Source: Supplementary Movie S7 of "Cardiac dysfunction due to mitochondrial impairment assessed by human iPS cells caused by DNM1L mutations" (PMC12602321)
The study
The authors made iPS cells from two children with de novo DNM1L missense mutations (p.Leu406Ser, patient 1; p.Thr586Lys, patient 2), turned them into cardiomyocytes and compared their mitochondria, calcium and beating with cells from a healthy donor. DNM1L encodes Drp1, a protein of mitochondrial division.

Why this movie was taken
It is one of 15 movies of beating cardiomyocytes, apparently three cell lines, each before and after isoproterenol (0.03, 0.1, 0.3, 1.0 µM; 5 min at each dose). The movies are not labelled individually. If they are ordered by line and then dose, this is patient 1 at 0.03 µM, but line and dose are unsure. Single panel, phase contrast, no fluorescent marker, SI8000 live-imaging system, 4× objective. Recordings were 10 s at 150 frames/s; the playback rate of this file is not stated and no clock is printed. Scale bar 200 µm.

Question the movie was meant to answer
How does the cell layer move during beating (rate, speed of contraction and relaxation) in this line and condition?

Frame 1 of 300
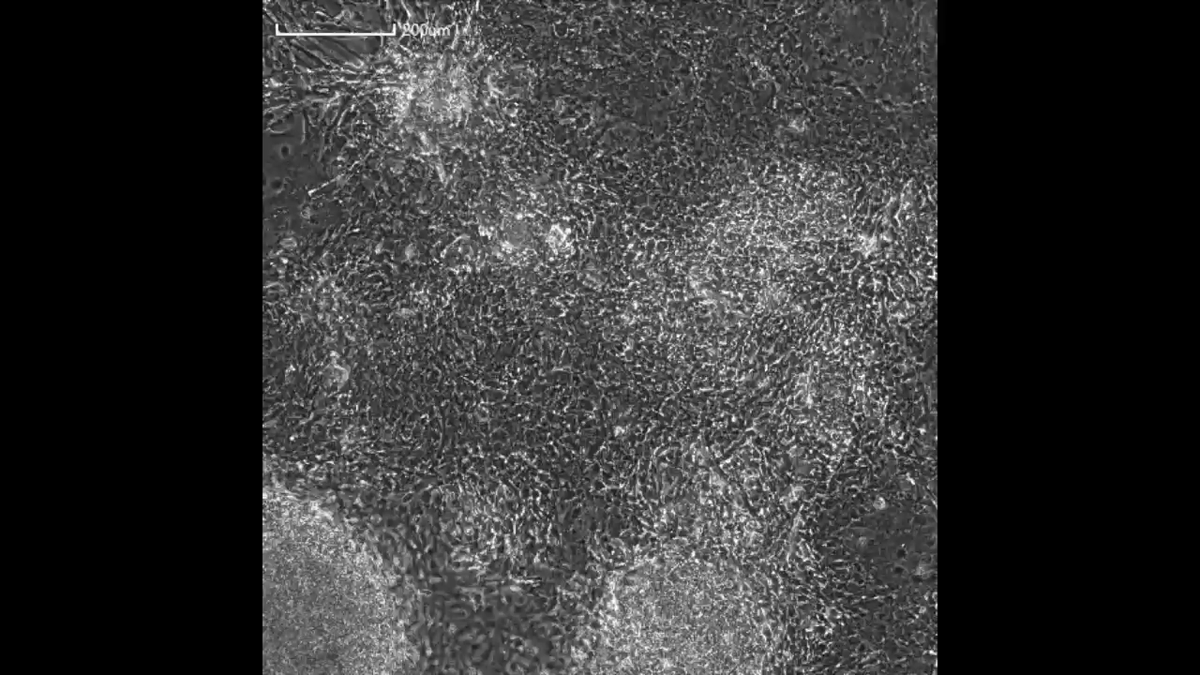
These iPS-derived cardiomyocytes form a connected sheet that normally paces itself. Pacemaker-like cells depolarise spontaneously, gap junctions pass the action potential on, and calcium entering through L-type channels releases more from the sarcoplasmic reticulum, so myosin pulls on actin. Relaxation follows as SERCA and the sodium–calcium exchanger clear calcium, and both pumping and cross-bridge cycling depend on ATP. A Drp1 mutation that impairs mitochondrial division could therefore plausibly slow contraction or relaxation. Isoproterenol, if present here, would act through β-adrenergic receptors, cAMP and PKA to speed the beat and calcium reuptake; the line and dose are uncertain.

The culture is nearly confluent but uneven. Small, tightly packed cells make up most of the layer, and two dense, rounded mounds, hundreds of micrometres across, are probably multilayered aggregates. Near one corner, long strands converge on a compact cluster beside a flatter, sparse area; these may be aligned myocytes or stromal cells under tension. Such junctions between thick and thin tissue could make displacement uneven, since stiff or non-muscle regions would be dragged passively. Phase contrast shows cell edges and thickness, not sarcomeres, mitochondria or calcium, and one still frame cannot tell whether the sheet is resting or contracting.

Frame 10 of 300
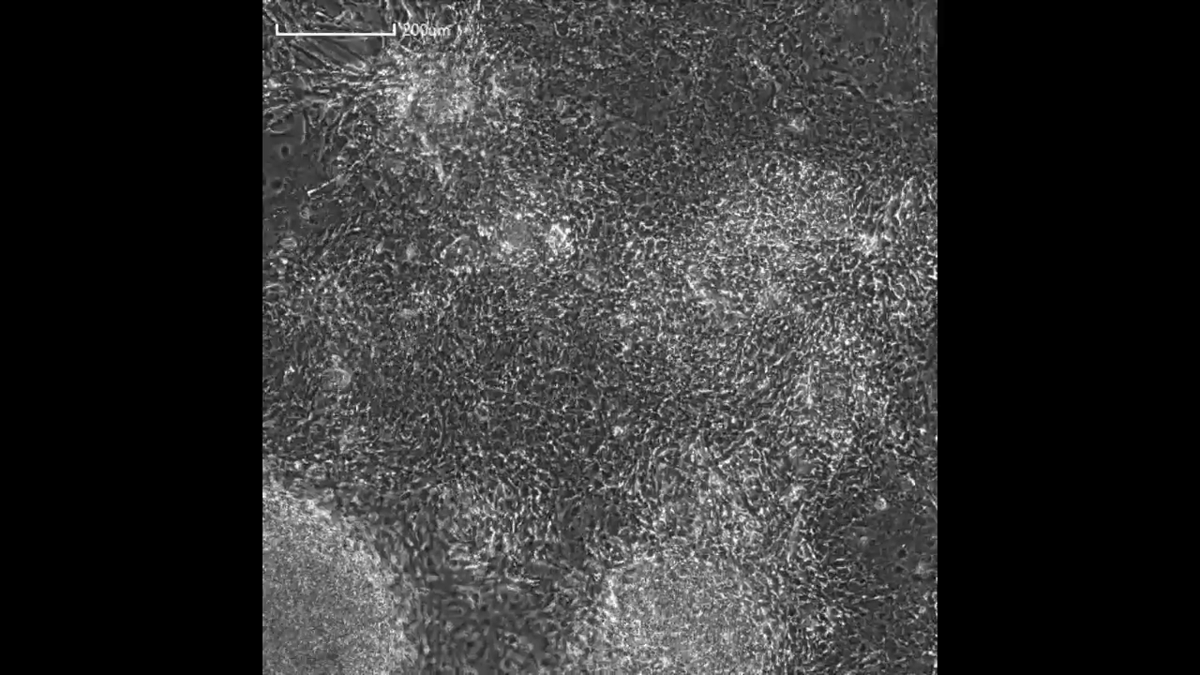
The sheet rests through frame 7 and then starts to contract at frame 8; by frame 10 it is well into systole. Cells in the band between the two mounds have already been drawn about 10 µm toward the mound on the cluster's side, and the facing rim of the other mound follows by about 8 µm. A patch at the field's edge has moved about 7 µm into the layer and the compact cluster about 3–4 µm, whereas most mid-layer cells move only 1–3 µm and the interior of the cluster-side mound stays put. Near-simultaneous movement over more than a millimetre fits an action potential passed through gap junctions, with calcium release engaging cross-bridges almost everywhere together.

If the 300 frames span the 10 s recording, most of this shortening took about 0.1 s, after a rest of at least 0.23 s. Places that move most need not be those that shorten most, because soft tissue is dragged by its neighbours. One onset gives no beat rate and says nothing yet about Drp1 or isoproterenol.

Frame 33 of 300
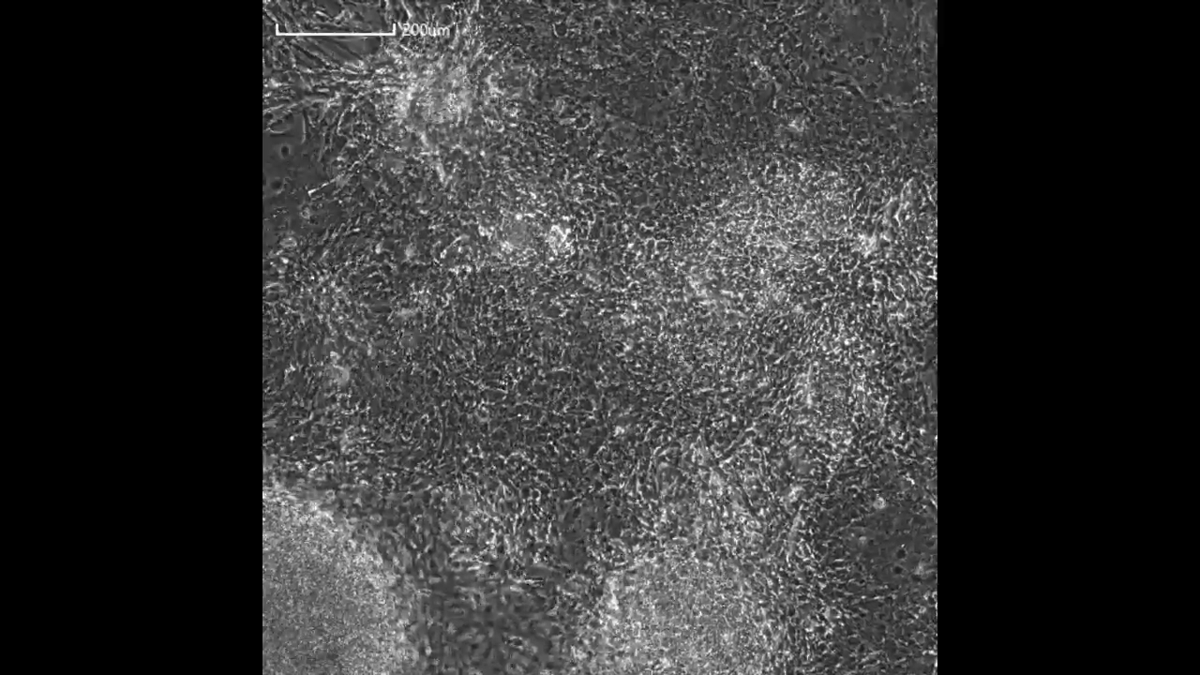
The sheet completes its first beat here and settles back to rest. Shortening tops out near frames 13–15, with cells between the mounds about 12 µm from their resting places, pulled toward the cluster-side mound. That mound's rim moves about 3 µm inward and the other mound's facing rim about 9 µm, so only the mound interiors are nearly still (under 0.3 and about 1.7 µm), probably because thick tissue is stiff, well anchored or evenly loaded. Cells start back around frame 16, are within about 1 µm of rest in most places by frame 25 and have returned by frame 33.

The return fits calcium clearance by SERCA and the sodium–calcium exchanger, which lets cross-bridges detach while titin and the stretched neighbouring tissue recoil.

If 300 frames span 10 s, relaxation begins about 0.25 s after onset and the excursion lasts roughly 0.6 s. The picture is held unchanged over frames 18–21, so the relaxation speed of this beat is unreliable. A Drp1 or isoproterenol effect would need comparison with the other lines and doses.

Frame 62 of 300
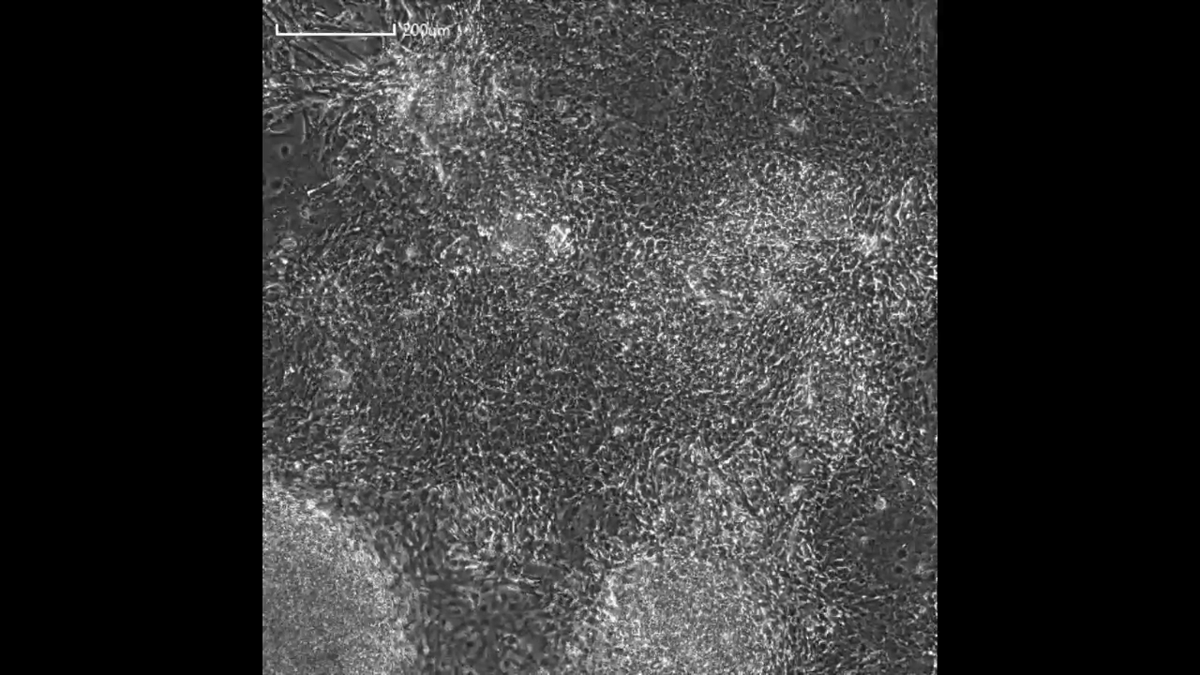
The sheet stays in diastole from frame 33 to 58 and then starts its second beat at frame 59. By frame 62 cells between the mounds are already about 10 µm toward the cluster-side mound, the edge patch has moved about 8 µm and the cluster about 4 µm, in the same directions as in the first beat. The interior of the cluster-side mound again holds still. The repeat of the same movement map suggests that the same tissue pulls and the same tissue yields each time.

During the pause, pacemaker-like cells are probably depolarising slowly towards threshold, through funny current and sodium–calcium exchange, with little IK1 to hold them back. Isoproterenol would be expected to shorten this phase.

If 300 frames span 10 s, the onsets at frames 8 and 59 lie 1.7 s apart, about 35 beats per minute, with roughly 1.1 s of rest between the end of one beat and the start of the next. One interval cannot show regularity or a drug or Drp1 effect.

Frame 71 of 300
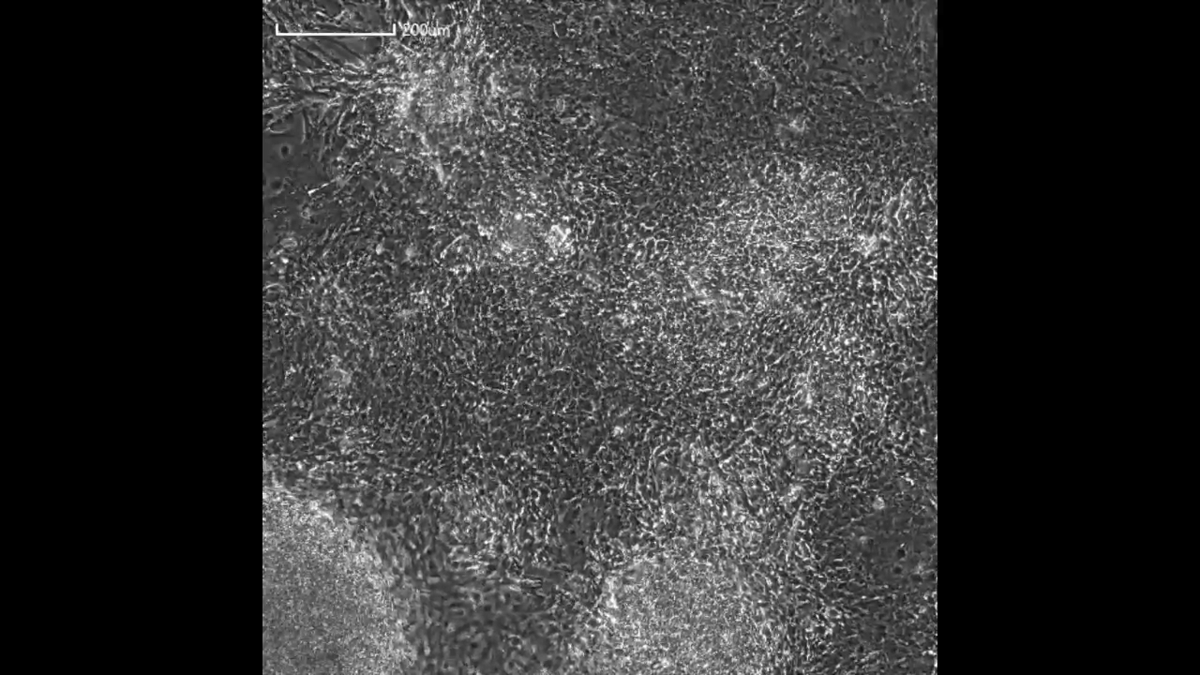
The sheet completes its second contraction and is about half relaxed by frame 71. Cells between the mounds reach about 12 µm of displacement at frames 64–66, as in the first beat, then fall to 7.5 µm at frame 69 and under 4 µm at frame 71. The edge patch, near 9.5 µm at its peak, is still at about 5 µm, and the cluster has gone from nearly 5 µm to 2 µm. The short hold near peak fits the action-potential plateau, when L-type calcium entry keeps cross-bridges cycling; the retreat fits calcium removal by SERCA and the sodium–calcium exchanger, followed by elastic recoil.

Tissue across the field turns back within a few frames of each other, so relaxation is coordinated, although the edge patch trails. If 300 frames span 10 s, relaxation begins about 0.3 s after onset and half the displacement is lost by about 0.4 s. That duration reflects how long calcium stays high as well as how quickly it is removed, so it cannot by itself identify Drp1 or a drug.

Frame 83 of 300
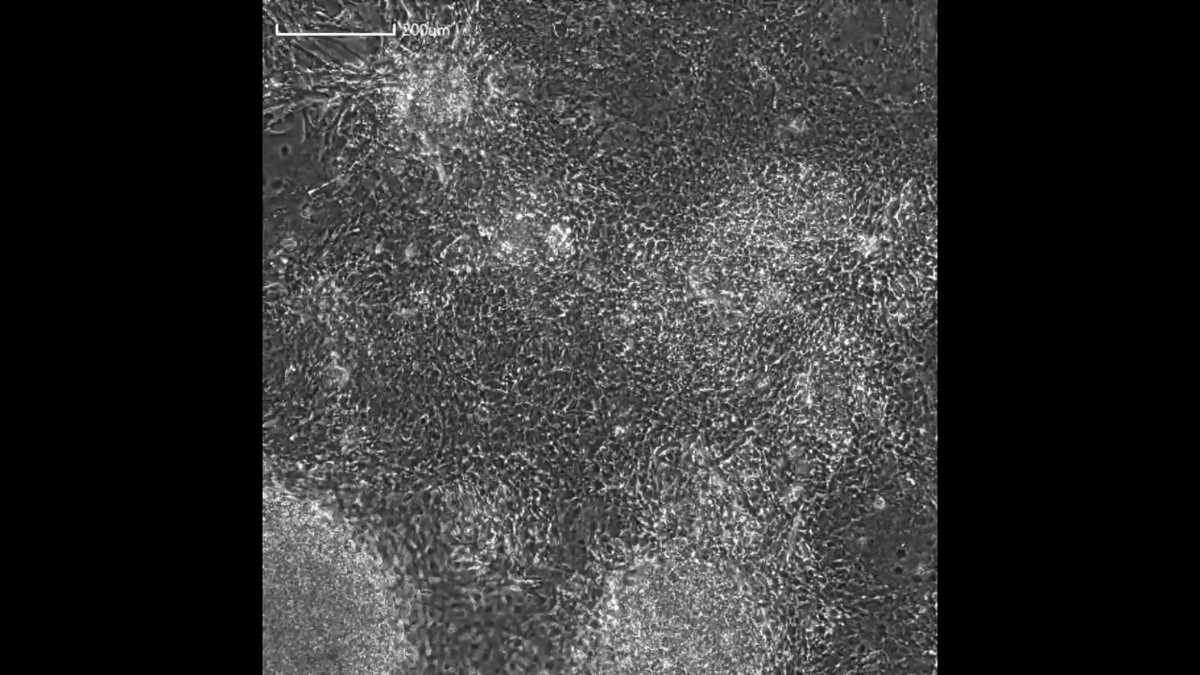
The sheet finishes relaxing from its second beat and is back in diastole by frame 83. Cells between the mounds fall from about 4 µm at frame 71 to about 1 µm by frames 75–76 and 0.3 µm by frame 83; the edge patch is the slowest, with about 0.6 µm left at frame 83. Relaxation is much slower than shortening: the field-averaged retreat peaks near 11 µm/s, against about 30 µm/s at onset, if 300 frames span 10 s. Nine-tenths of the displacement is gone about 0.6 s after onset.

A rapid start and a drawn-out return are expected when calcium release is triggered almost at once but removal depends on pumps and exchangers working over hundreds of milliseconds; passive tissue recoil adds to the tail. Slow SERCA uptake, a long action potential or limited ATP could each draw it out further. The movie shows motion only, so it does not say which applies or whether mutant Drp1 is involved.

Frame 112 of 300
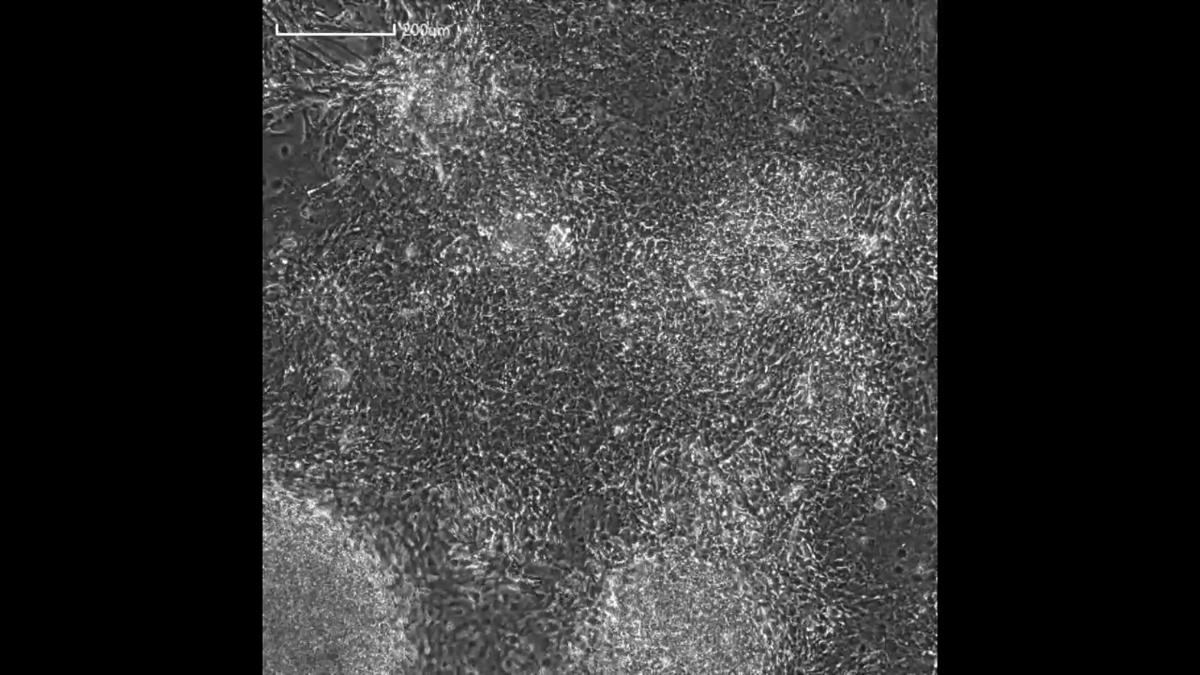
The sheet rests in diastole until about frame 110, then launches its third beat, clear at frame 111. By frame 112 cells between the mounds have moved about 8 µm toward the cluster-side mound, that mound's neighbour is yielding at its facing rim by about 7 µm, and the edge patch is at about 4 µm. Through the rest period cells hold their places to within a fraction of a micrometre once the small tail of relaxation is over, so there is no creeping shortening and no visible local twitch.

The resting tissue presumably has low cytosolic calcium and mostly detached cross-bridges while pacemaker-like cells approach threshold; small calcium sparks or waves would not show in phase contrast. Onsets at frames 8, 59 and 111 are 51 and 52 frames apart, about 1.7 s each if 300 frames span 10 s, or 35 beats per minute. Such equal intervals suit one dominant, stable pacemaker with reliable conduction into this field. They do not assign line or dose.

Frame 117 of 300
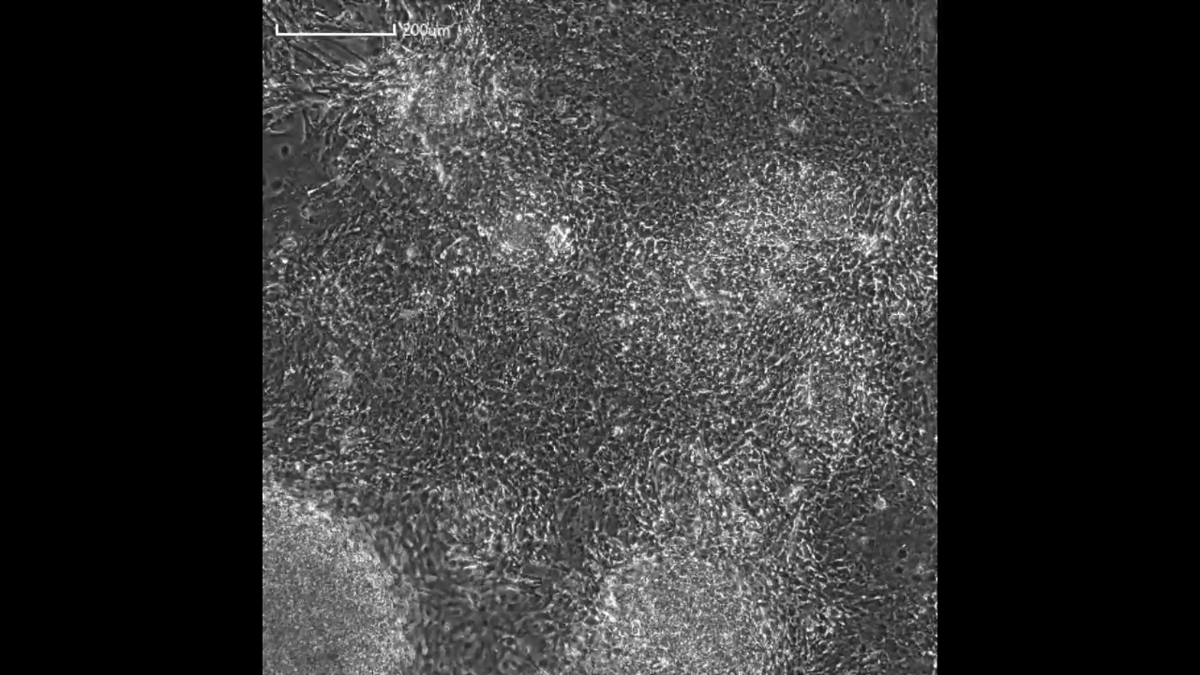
The sheet reaches the peak of its third contraction by frame 117. Cells between the mounds go from about 8 µm at frame 112 to 12 µm at frames 116–117, the edge patch reaches 9.5 µm and the cluster about 4.4 µm, the same amplitudes as in the earlier beats. Most of the motion comes in the first three or four frames after onset and then flattens, which fits rapid calcium release followed by a hold in which cross-bridge force balances the tension in stretched tissue.

The amplitude is repeated beat after beat, so calcium release and recruitment appear consistent, with no sign of alternating strong and weak beats. The ring-shaped cell and its neighbours lose definition partly because they are moved and compressed. If 300 frames span 10 s, displacement passes half its peak in under 0.1 s and comes near its maximum by about 0.2 s. Amplitude here is displacement, not force, and says nothing alone about Drp1 or isoproterenol.

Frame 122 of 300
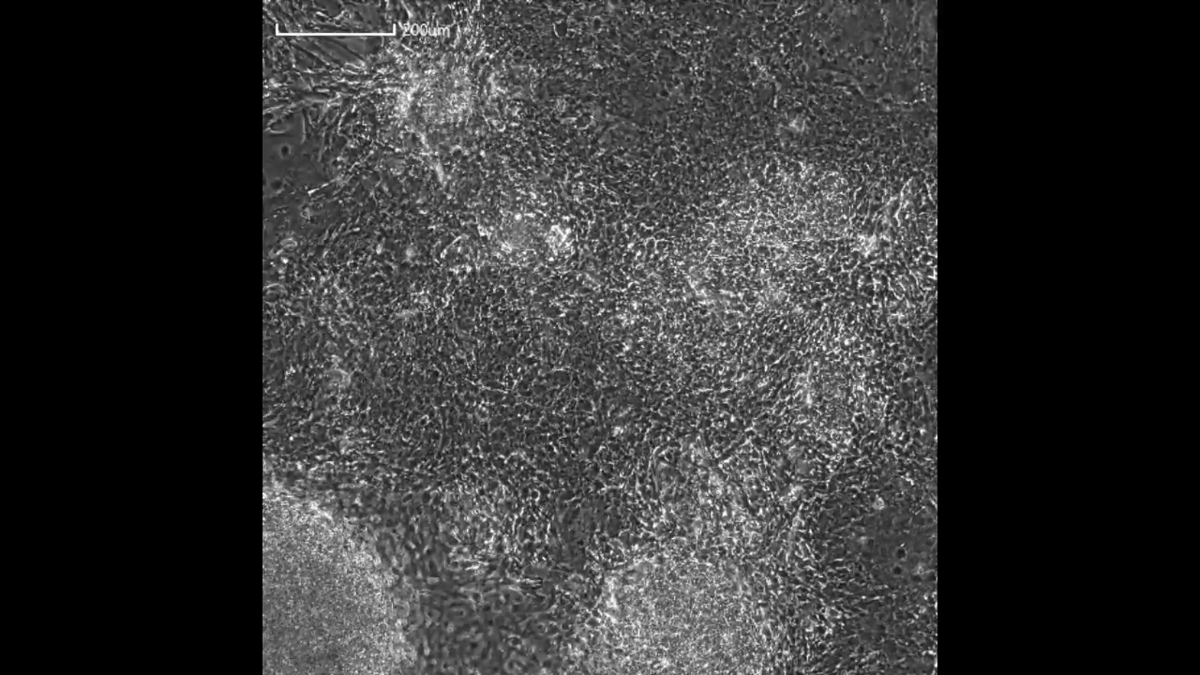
The sheet relaxes through this interval and is about half-way back by frame 122. Cells between the mounds fall from 12 µm at frame 117 to under 4 µm, the edge patch from 9.5 to about 5 µm and the cluster from over 4 to about 2 µm. The field-averaged retreat is fastest near frame 121, about 11 µm/s if 300 frames span 10 s, roughly a third of the speed of shortening.

The tissue between the mounds recoils quickly at first and then slows, with a visible bend near 3–4 µm. In other hiPSC-cardiomyocyte sheets, relaxation has an early fast part, probably driven by calcium uptake through SERCA, and a later slow part that may reflect sodium–calcium exchange during repolarisation (PMC7511828). A similar pair of processes could act here, but release of tension by a neighbour that relaxes on its own schedule would give the same bend. Calcium or voltage imaging would be needed to choose, and to tell whether Drp1 slows either step.

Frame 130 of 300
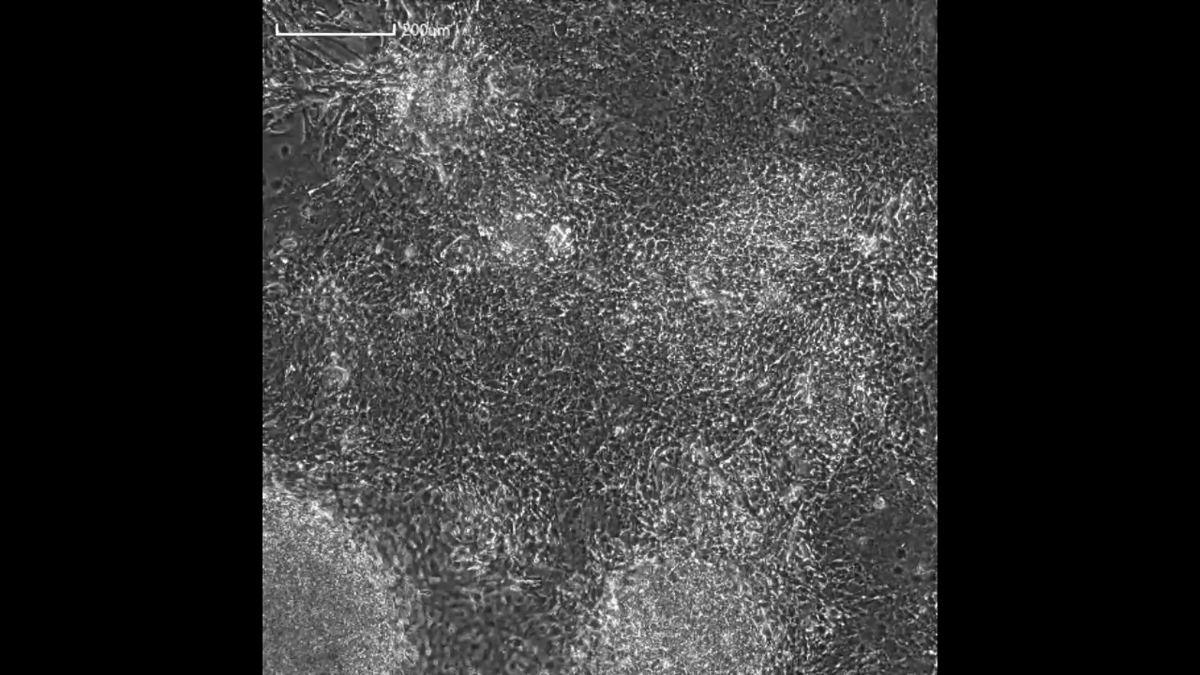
The sheet completes relaxation and is close to diastole by frame 130. Cells between the mounds settle from under 4 µm at frame 122 to 0.6 µm, the edge patch from 5 to 0.7 µm, and the ridge of thicker tissue across the layer is already back in place. The last fraction of a micrometre fades slowly, as expected if residual calcium is still being cleared or if tissue recoils viscously.

No patch twitches alone during this return. Visible local contractions, as from asynchronous firing or large spontaneous calcium release, are therefore absent here, though small calcium sparks or waves would escape phase contrast.

If 300 frames span 10 s, about nine-tenths of the displacement is gone by frame 127, some 0.5–0.6 s after onset. At about 35 beats per minute this leaves around 1.1 s of rest per cycle, so diastole is long enough for relaxation to finish. A faster rhythm would test that reserve more severely.

